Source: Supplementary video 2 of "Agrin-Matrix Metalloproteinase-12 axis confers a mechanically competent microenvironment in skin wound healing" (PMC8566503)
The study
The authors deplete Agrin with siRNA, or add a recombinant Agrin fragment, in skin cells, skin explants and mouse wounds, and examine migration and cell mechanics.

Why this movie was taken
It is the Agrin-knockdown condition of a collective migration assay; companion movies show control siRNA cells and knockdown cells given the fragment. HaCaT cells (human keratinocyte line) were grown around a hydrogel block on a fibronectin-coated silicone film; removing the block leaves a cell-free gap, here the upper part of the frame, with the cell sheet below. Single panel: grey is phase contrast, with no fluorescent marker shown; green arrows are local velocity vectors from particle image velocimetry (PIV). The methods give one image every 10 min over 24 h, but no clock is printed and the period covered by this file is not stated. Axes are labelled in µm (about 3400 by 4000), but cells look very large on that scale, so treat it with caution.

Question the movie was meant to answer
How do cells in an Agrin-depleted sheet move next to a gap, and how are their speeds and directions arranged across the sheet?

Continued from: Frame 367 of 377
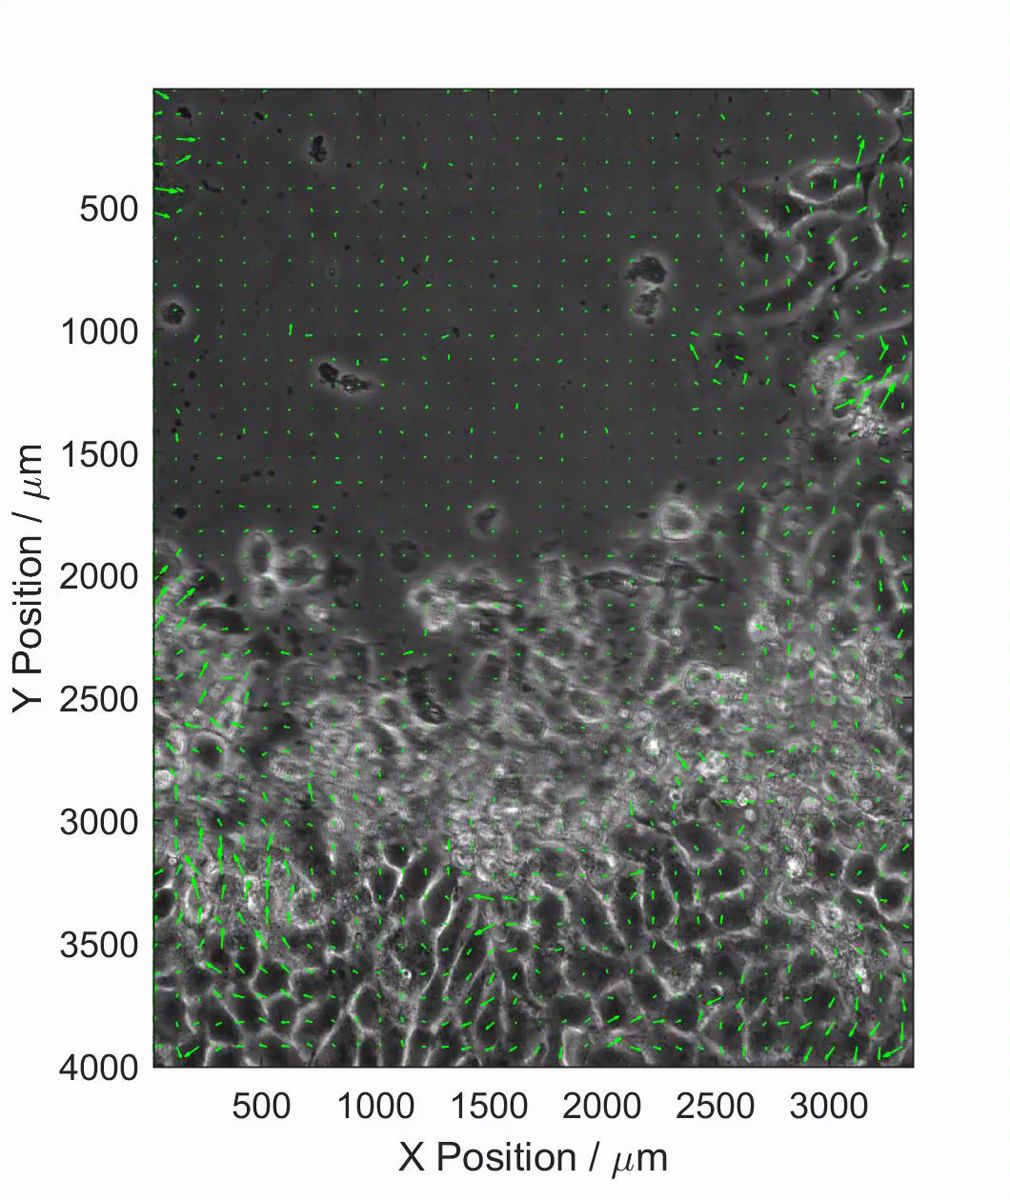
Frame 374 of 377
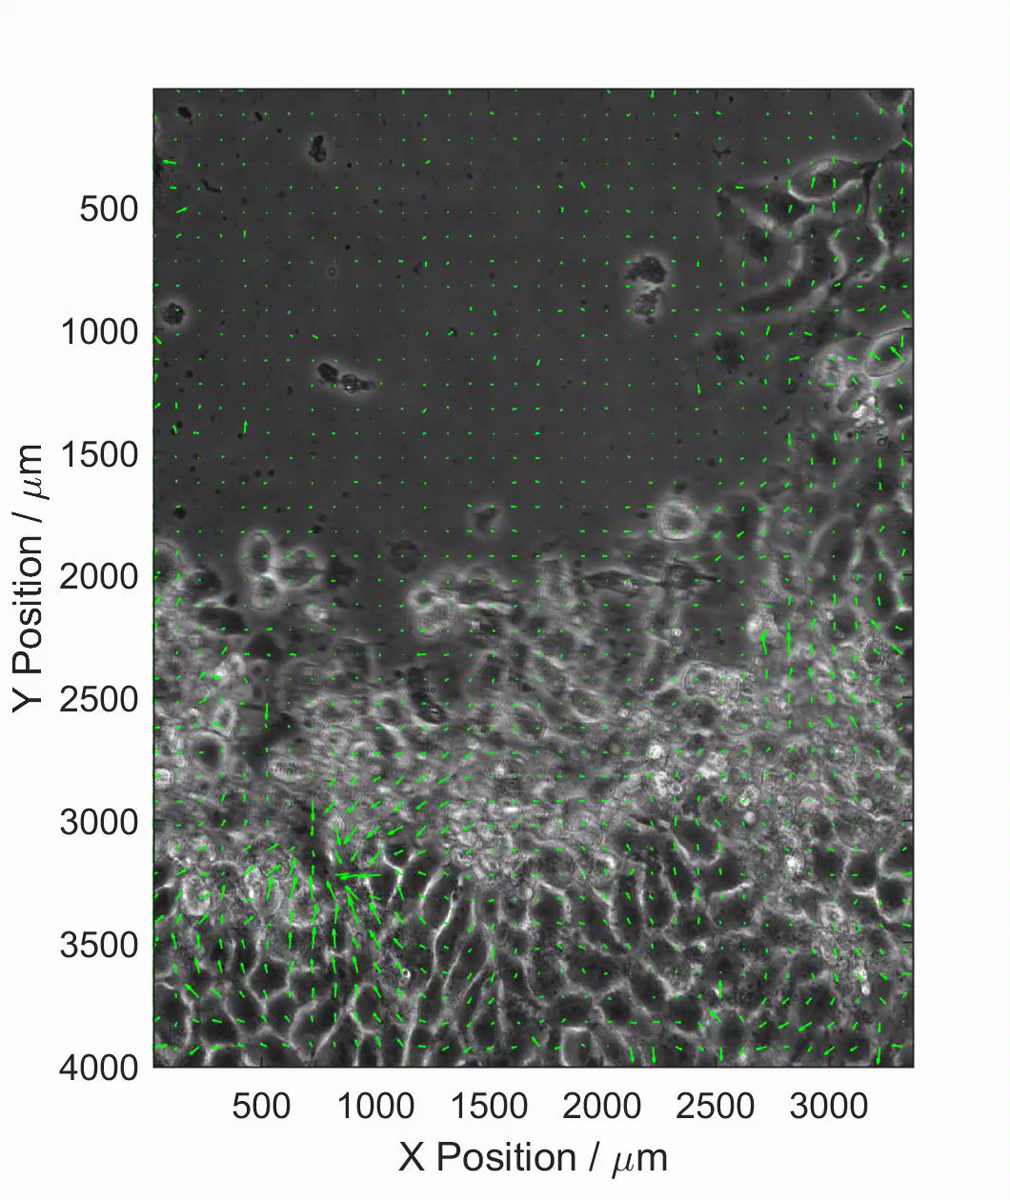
The deep left arrows no longer show a simple gapward surge; they now converge on a focus left of centre, well behind the front. Cells behind it head gapward, neighbours from the centre move sideways, and those just ahead move back toward it. If the inward flow is real, cells there are locally compressing, overlapping or leaving the plane, perhaps through a brief actomyosin contraction. The implied movement is small, about a tenth of a cell width, because arrows at this stage are drawn long for little displacement. The dark, elongated patch beside the focus was already there, so it is not space newly vacated by this flow. Agrin-depleted rear cells probably still pull on one another over several cell widths, without helping the margin. One velocity field cannot show that this persists, and PIV may partly follow the changing texture of the granular cells beside it.

The central stream and deep right drift have weakened, leaving a modest gapward group near the right flank. The margin and its rounded cell stay put. In the flanking tongue, a flat cell beside the granular bodies has become large, oval and refractile, perhaps entering mitosis or losing adhesion.

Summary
Keratinocyte sheets close gaps when front cells grip fibronectin and pull on followers through junctions. Times are frame numbers and do not measure elapsed time: the file holds 47 distinct images, each for 6 or 18 frames. This Agrin-depleted sheet began with patchy motion (frame 1), aligned toward the gap by 49, and surged with rear and front together, the deep right moving close to a cell width per image. It gained a little ground and had nearly stalled by 97 as a sharp-bordered cobblestone. Afterwards deep cells kept moving slowly, with one faster stream on the deep right around 169 to 192, and gapward flow came and went as separate corridors through 367. The main margin gained almost nothing after 97 and looks slightly further back in places. Meanwhile front cells turned granular, some collapsing into bright bodies (175), and by about 300 the central front was as unchanging as fixed debris. A neighbouring layer entered from the right flank (145 to 169) and extended into the gap by 277. Motility and local coupling therefore persist at the rear; what fails is a living, working front, probably through loss of adhesion or cell death.

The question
The movie answers the question partly. Early on, cells aligned across the sheet and the rear was the fastest part (25 to 55). After the stall (97), cells move in transient, local groups, at roughly a twentieth to a fifth of the earlier displacement in most places, and the faster motion of the old sheet lies mostly in deep or mid-depth cells while the front stays slow (127, 319). Directions vary between gapward corridors, sideways shear and rearward motion (247, 265). The flanking layer is the exception, with aligned sideways entry at 151. Arrow lengths cannot be compared across the file: late arrows stand for about six times less displacement than early ones, and the deep right swirl at 49 is probably a tracking failure. In the companion rescue movie, aligned motion reaches the margin, the sheet crosses the field and no inert front forms; the control also advances throughout. This agrees with a role for Agrin, but one field per condition cannot exclude differences in culture health.

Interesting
First, breakdown spreads from the front rearward: front cells are granular centrally by 127, collapse on the left at 175, and are granular across most of the front half by 277. The central front is motionless from about 300 while deeper cells still remodel. I am confident of the change and the stillness, and fairly confident that many of these cells are dead or dying. Agrin loss, transfection toxicity or local culture damage could each cause it. Death and viability markers, with E-cadherin and focal adhesion imaging, would separate these.

Second, the flanking layer spreads while the original margin stalls (151 to 277), suggesting that stalling is not uniform across this culture. Local density, residual Agrin or substrate could explain this. I am fairly sure of the contrast, but less sure of the layer's origin. Wider-field imaging, Agrin staining and traction maps would test it.

Third, the stall at 97 comes with sharper borders and several rounded cells, some followed by paired outlines. Sharp cobblestone borders also appear in the rescued sheet as it slows, so they probably mark slowing and packing rather than Agrin loss. Confidence is moderate. Live junction and myosin reporters would show whether tension rises first.

